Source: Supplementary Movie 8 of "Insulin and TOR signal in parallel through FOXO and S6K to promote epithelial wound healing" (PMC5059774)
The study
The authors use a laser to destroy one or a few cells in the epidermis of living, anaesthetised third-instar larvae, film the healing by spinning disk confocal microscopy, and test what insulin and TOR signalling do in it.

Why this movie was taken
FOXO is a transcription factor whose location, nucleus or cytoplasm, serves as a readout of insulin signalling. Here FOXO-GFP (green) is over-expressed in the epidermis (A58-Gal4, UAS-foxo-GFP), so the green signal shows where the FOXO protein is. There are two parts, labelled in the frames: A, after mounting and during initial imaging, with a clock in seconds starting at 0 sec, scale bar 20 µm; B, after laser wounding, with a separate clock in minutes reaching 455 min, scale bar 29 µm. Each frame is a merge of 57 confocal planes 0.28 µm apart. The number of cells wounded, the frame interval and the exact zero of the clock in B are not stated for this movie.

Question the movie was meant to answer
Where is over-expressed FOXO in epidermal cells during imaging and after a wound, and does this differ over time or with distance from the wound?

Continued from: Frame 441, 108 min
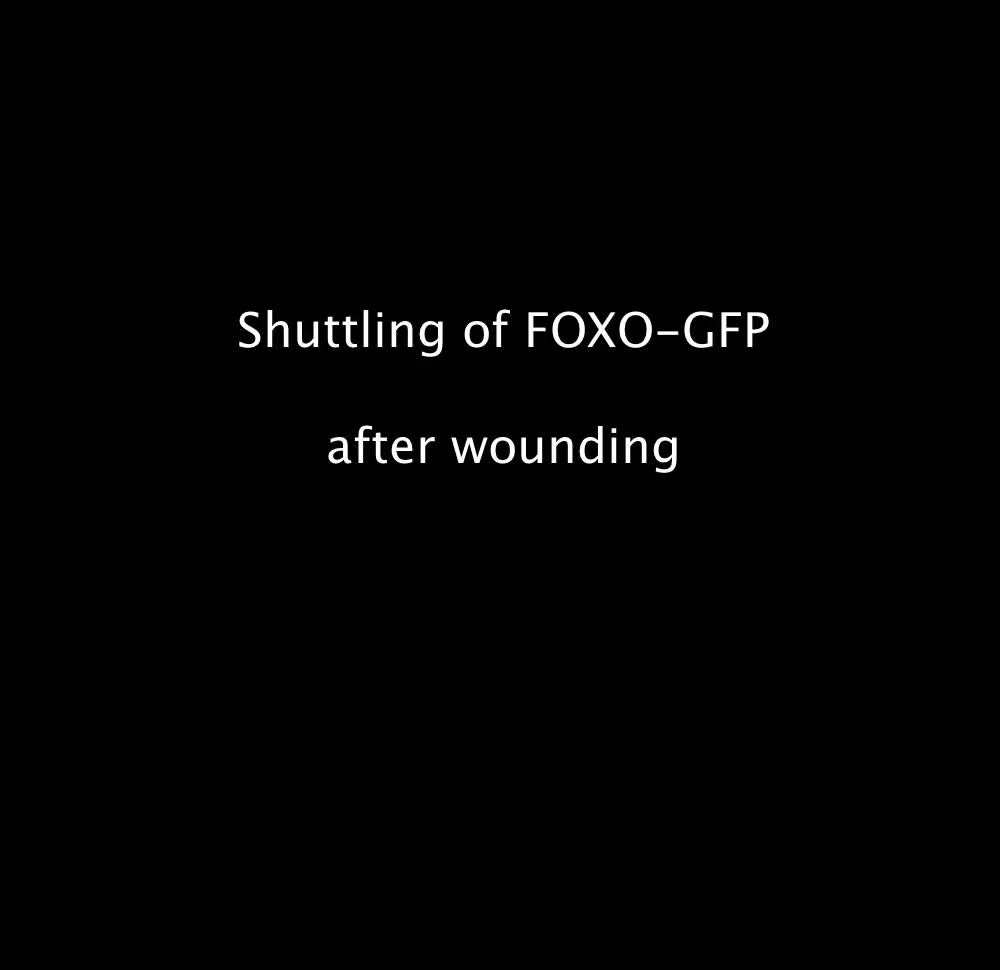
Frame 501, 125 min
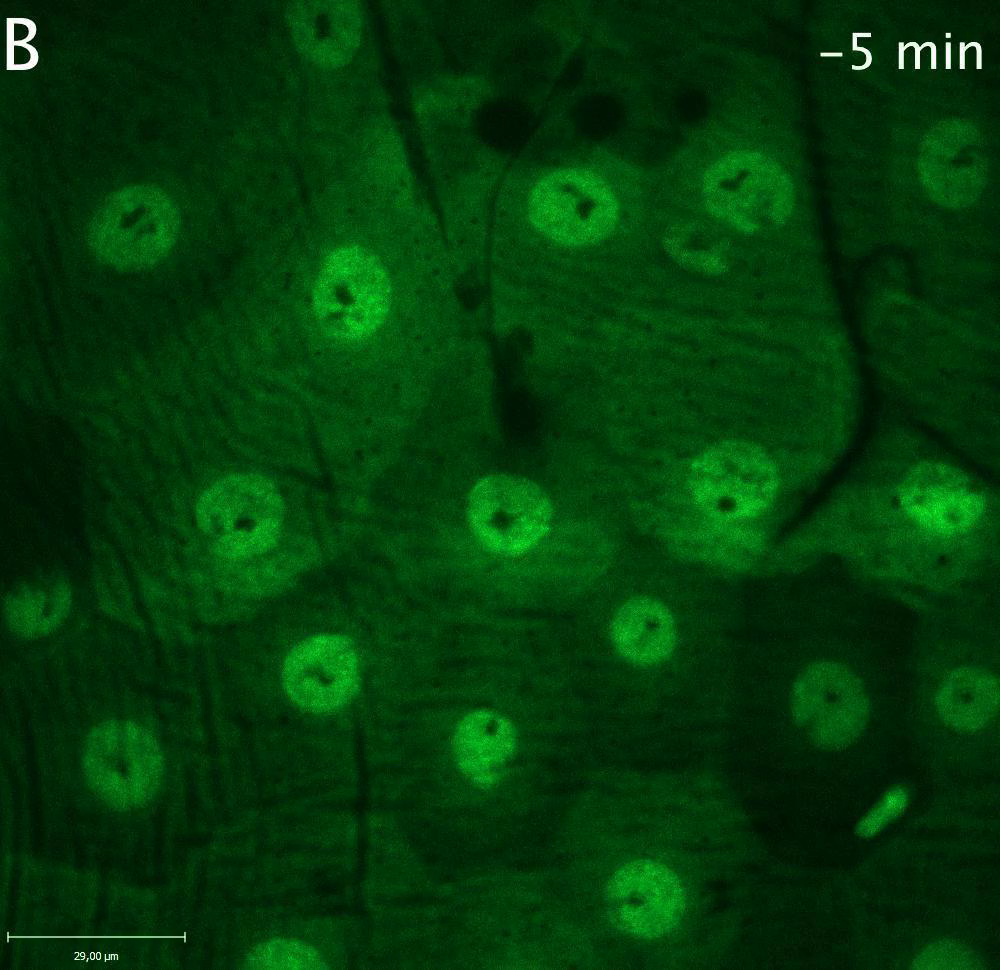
FOXO is already mainly nuclear in the epidermis of part B at −5 min, and no wound is evident. If zero marks the laser hit, as the negative clock suggests, this confirms that nuclear FOXO here precedes wounding. It matches the end of part A and probably has the same cause, reduced PI3K/Akt signalling or stress from mounting and imaging, but how long this larva had been mounted is not shown.

Almost every nucleus in this new field exceeds its cytoplasm, with one or more sharply bounded FOXO-free patches, which fits the nucleolus. Cytoplasmic FOXO differs between patches with abrupt edges, so neighbouring cells probably express different amounts; even a very FOXO-poor cell has a clearly FOXO-richer nucleus. Nuclear-to-cytoplasmic contrast is therefore a safer readout than brightness alone.

The dark branching lines and blotches are probably folds or overlying or underlying structures, and must not be mistaken for damage. With nuclei already loaded, a wound-induced import would be hard to detect, whereas export would be clear.

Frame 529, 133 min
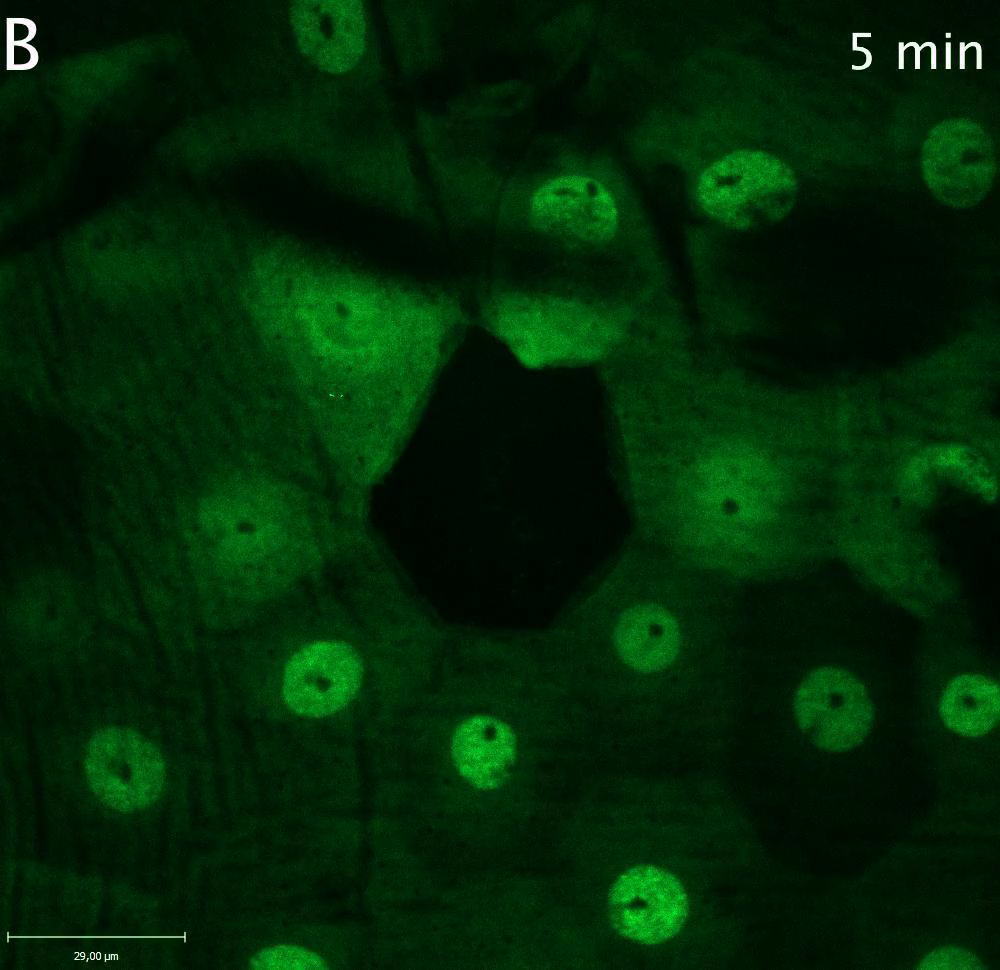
The laser kills what looks like a single epidermal cell, and several surrounding cells then move FOXO back out of their nuclei within about five minutes. At 0 min, sharp puncta across and beside the central nucleus mark probable laser damage, while neighbouring nuclei remain FOXO-rich. By 5 min that cell and its nucleus are gone, leaving a polygonal gap about 45 µm across, probably bounded by its former neighbours.

Three nuclei flanking the gap now nearly match their cytoplasm, as do two farther out on one side. Their nucleoli are still discernible and the cytoplasm around some is brighter, which favours export over lost focus. Renewed PI3K/Akt signalling is plausible; wound-induced calcium or impaired nuclear retention are alternatives.

Proximity alone cannot explain it: nuclei beside the opposite edge stay FOXO-rich, while some more distant ones lose it. New dark bands elsewhere are probably tissue folding out of depth, not further wounds.

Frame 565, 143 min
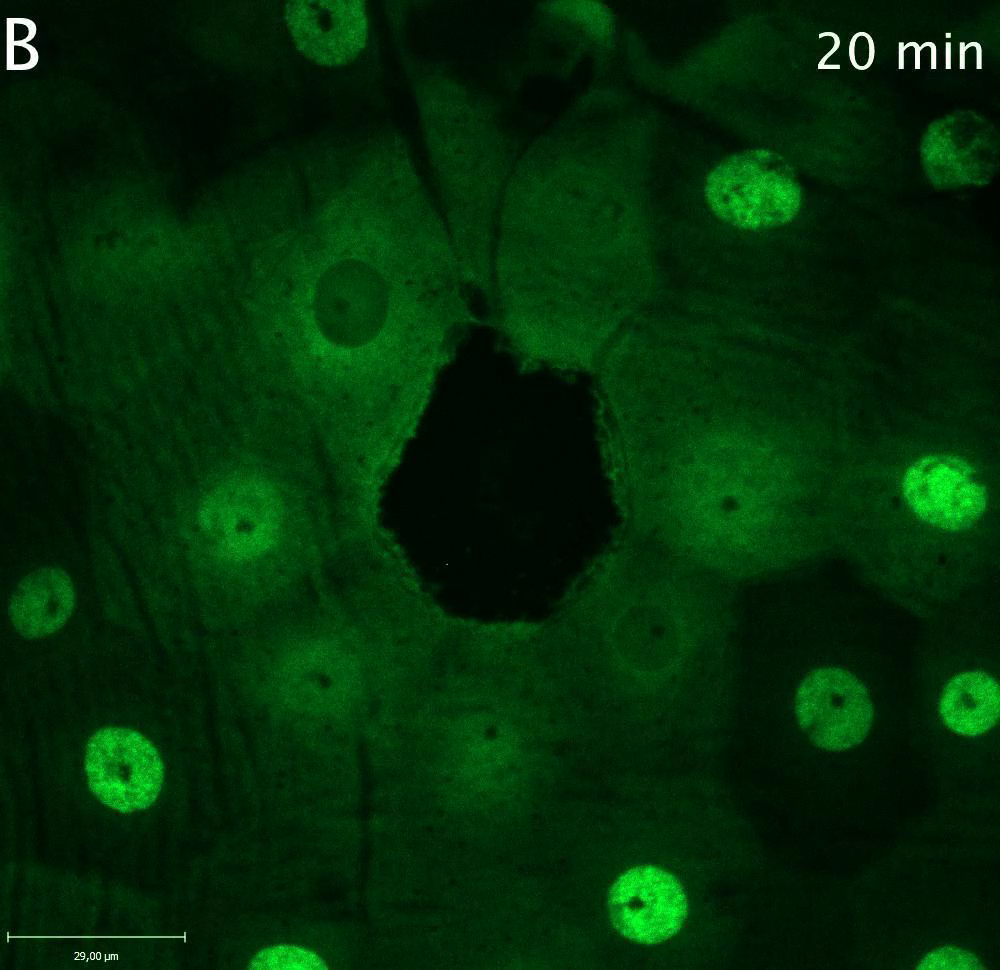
All seven cells around the wound have now moved FOXO out of their nuclei, while some second-row cells that did so early are already taking it back. By 10 min the cells along the late-responding edge nearly match or fall below their cytoplasm, and the last neighbour, beside a tissue fold, follows by 20 min. One side's nuclei dip below cytoplasm at 10 min, and one stays there; two others drift back toward equality.

Farther out, one nucleus is FOXO-poor at 10 min but refilling by 15 and strongly FOXO-rich at 20; another refills similarly. More distant nuclei do the opposite of the wound neighbours: several gain FOXO, brightening by about a third to two thirds between 5 and 20 min without matching cytoplasmic gain, probably because the import seen with mounting and imaging continues there. A spreading, brief signal, lasting longer beside the damage, would fit, probably raising PI3K/Akt activity against this background; calcium could be upstream. In companion recordings of this study, other wounds show calcium raised in surrounding cells within a minute and PIP3 clearly raised at the wound edge by 24 min.

The wound margin turns jagged, with thin FOXO-GFP fringes, and the gap narrows by a few micrometres. Edge cells are probably extending protrusions, but actin is not labelled.

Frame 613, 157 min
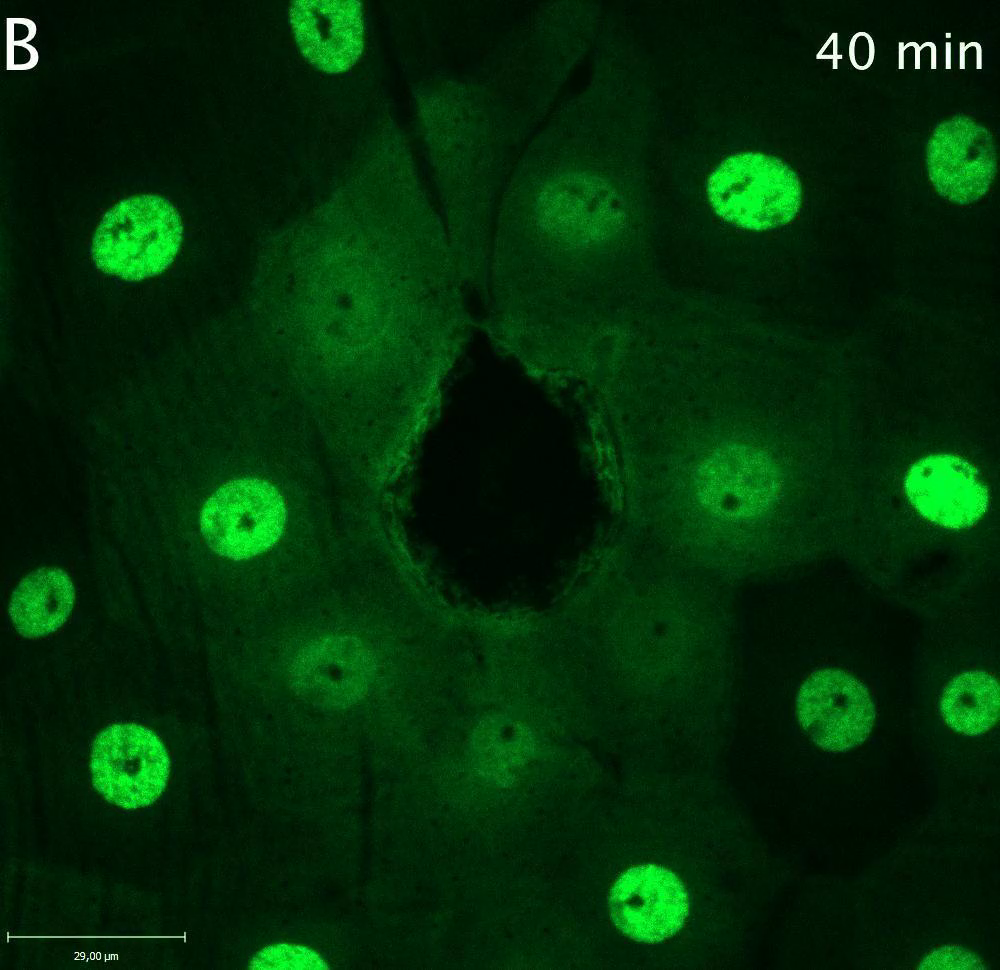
The cells around the wound are now taking FOXO back into their nuclei, so the wound-induced export is transient even there. A second-row cell goes from near equality to strongly FOXO-rich between 20 and 35 min as its cytoplasm dims, which indicates redistribution. One flanking cell refills almost as early, while most neighbours are only partly refilled by 40 min. The late responder beside the fold dips slightly below its cytoplasm at 25 min, then exceeds it by 40. Two other neighbours, not FOXO-rich at 20 min, have only just passed equality.

This fits a pulse of PI3K/Akt activity fading at different times in each cell, though renewed stress signalling could also drive re-entry. Many distant nuclei, already FOXO-rich, go on gaining FOXO, so re-entry beside the wound joins a tissue-wide drift toward nuclear FOXO.

The gap narrows by about 6 µm and its outline rounds. A ragged FOXO-GFP-containing fringe widens inside the former margin, probably cytoplasm in ruffles or protrusions advancing from edge cells, perhaps with actomyosin tension rounding the edge.

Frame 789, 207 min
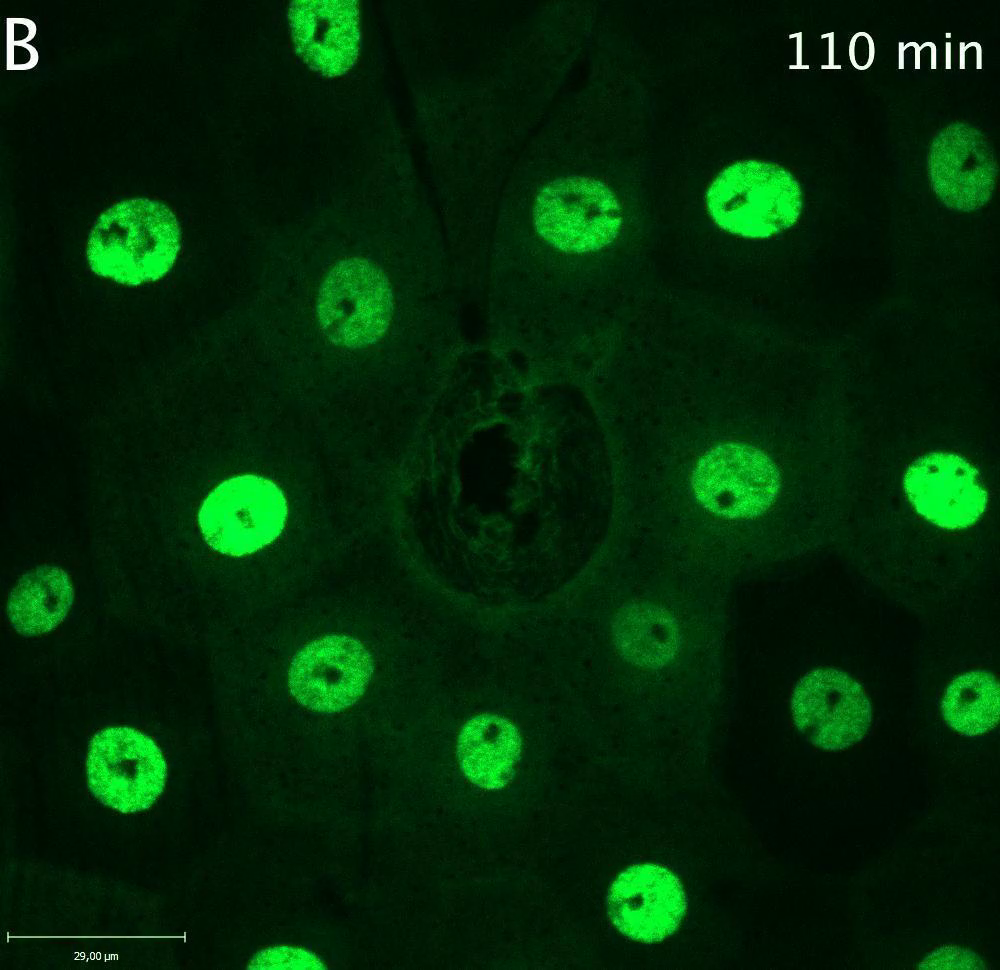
The cells around the wound keep returning FOXO to their nuclei, while thin extensions from them cover most of the gap. Re-entry is not smooth: between 40 and 60 min several neighbours pause, their nuclei nearly constant and their cytoplasm no brighter, so nothing marks a second export. From 65 min all seven gain nuclear FOXO again. By 110 min all are FOXO-rich and their cytoplasm is dimmer, but the last to refill has only about twice its cytoplasmic level, so re-entry is incomplete. A PI3K/Akt pulse fading cell by cell fits. Distant nuclei gain FOXO until about 55 min, then level off.

The open gap shrinks from roughly 31 µm to 10 µm across, while the former margin draws in only from about 40 to 34 µm and the nuclei hardly move. Closure therefore comes mainly from spreading, probably as thin lamellae whose folds make the fine FOXO-GFP network, which smooths by 110 min, with some contraction of the margin. In larval laser wounds insulin signalling, by removing FOXO from nuclei, is known to promote an actomyosin cable (PMC6352908), so over-expressed FOXO may weaken contraction here; myosin is not labelled. Closure continues as FOXO returns, so it does not visibly require sustained nuclear export.

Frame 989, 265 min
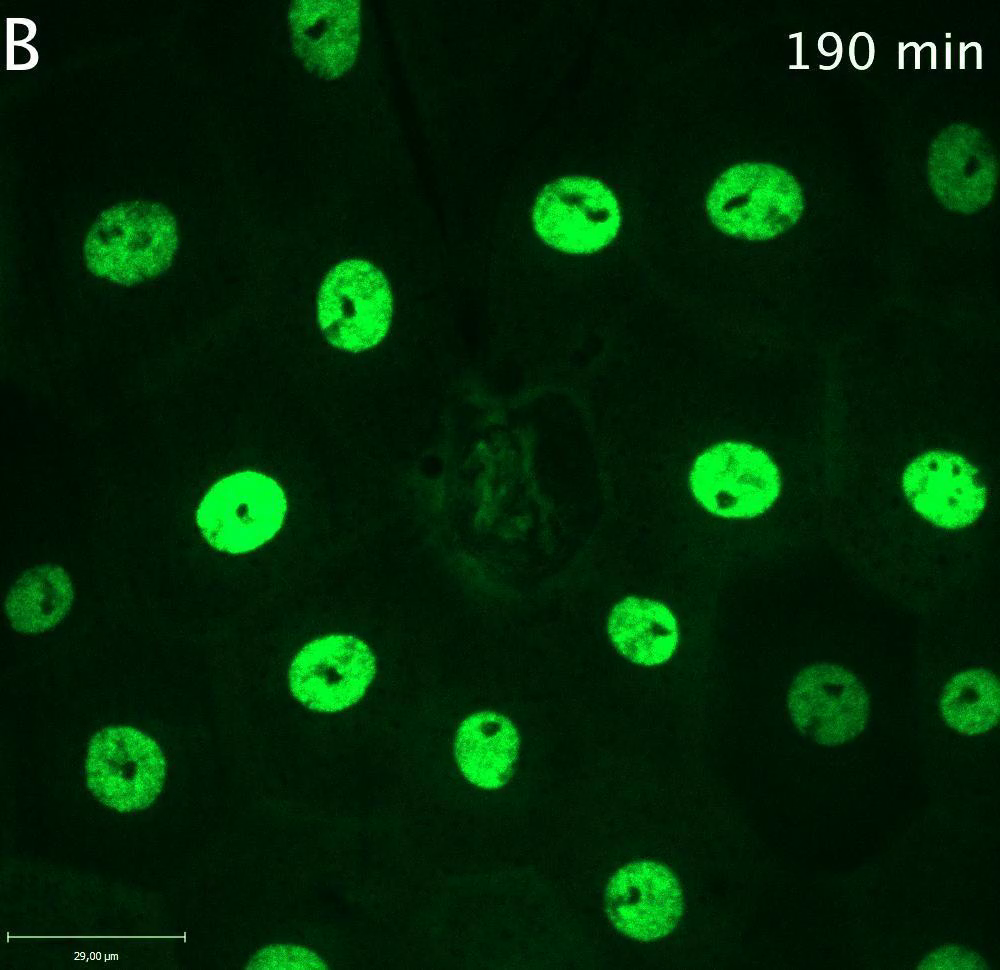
The cells around the wound close the gap between them while continuing to take FOXO into their nuclei. The opening shrinks from about 10 µm across to a small remnant by 135 min and is no longer discernible by 150 min. Bright, convoluted FOXO-GFP-containing ridges then appear where the opposing fronts meet, probably thickened or folded lamellae pressed together, though trapped debris is possible; they soften by 190 min. The old margin draws in further, from roughly 34 to 27 µm, and fades, so some contraction or evening-out of cell thickness continues alongside spreading.

Most neighbouring nuclei keep brightening as their cytoplasm dims, and the weakest fills mainly after 120 min. This fits PI3K/Akt activity still falling in them. Several distant nuclei instead fade slowly while remaining FOXO-rich, probably through bleaching, protein turnover or slight export, so the two groups become more alike.

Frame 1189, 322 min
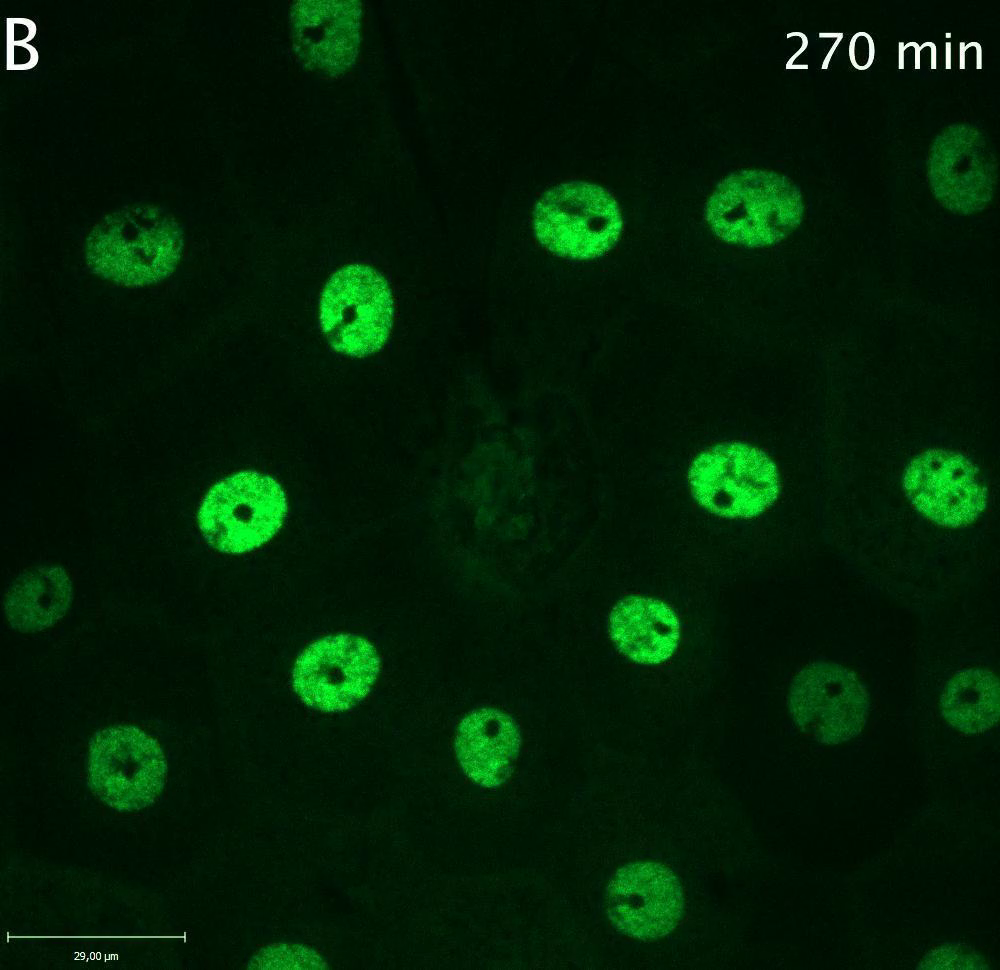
The resealed epidermis settles, with FOXO strongly nuclear in every cell from 190 to 270 min. The cells around the former wound have stopped gaining nuclear FOXO: their nuclei now fade gradually, as distant ones already did. Their cytoplasm stays equally dark, so FOXO-GFP is probably being lost from view through bleaching or protein turnover exceeding synthesis, rather than exported. This makes export a less likely cause of the earlier distant fading. PI3K/Akt signalling shows no sign of recovering, although prolonged mounting or imaging could be holding it down.

At the closure site, the FOXO-GFP-containing ridges and old margin fade further, more completely than general dimming would explain, probably as the joined lamellae flatten. Nuclei shift by only about 1 µm, so the cells stay spread over the gap without their nuclei being drawn in.

Several presumed nucleoli become rounder and more compact. Reduced ribosomal RNA synthesis under low TOR activity is one guess, but FOXO-GFP cannot test it, and less saturated signal also sharpens their outlines.

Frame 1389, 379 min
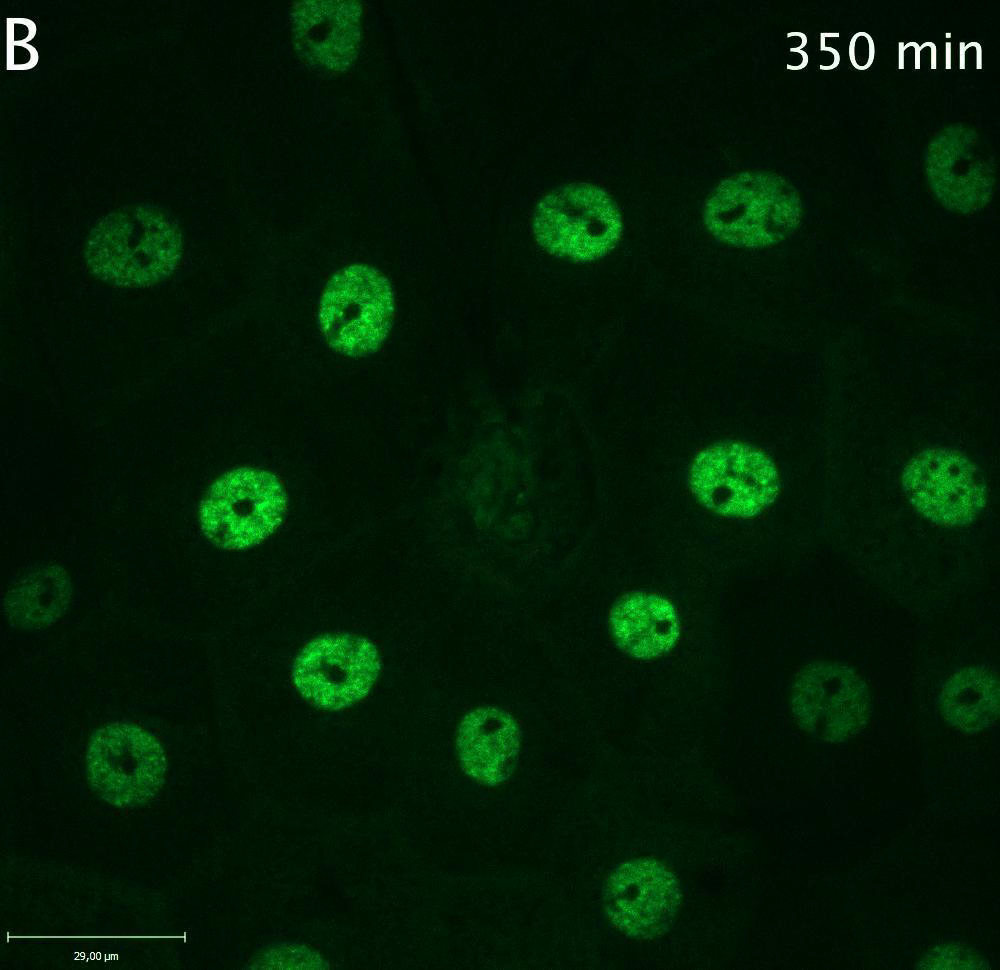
The resealed epidermis stays quiet from 270 to 350 min, with FOXO still strongly nuclear in cells beside the former wound and farther away. Nuclei in both groups keep dimming slowly, while their cytoplasm gains no visible FOXO-GFP. This again favours bleaching or protein turnover over export, and gives no sign of a second pulse or a recovery of PI3K/Akt signalling. The grainier look of the nuclei near the wound probably comes from the signal dropping below saturation, exposing FOXO's uneven distribution on chromatin rather than new binding.

The closure site does not reopen. Its faint ridges and old margin change little beyond dimming, and the nuclei move by 1 µm or less, so remodelling has nearly stopped at the level FOXO-GFP can show.

The FOXO-free patches no longer follow a compacting trend: two in the second row are now more elongated. That weakens my earlier guess about low TOR activity, and slight nuclear rotation or nucleolar movement may explain their shapes.

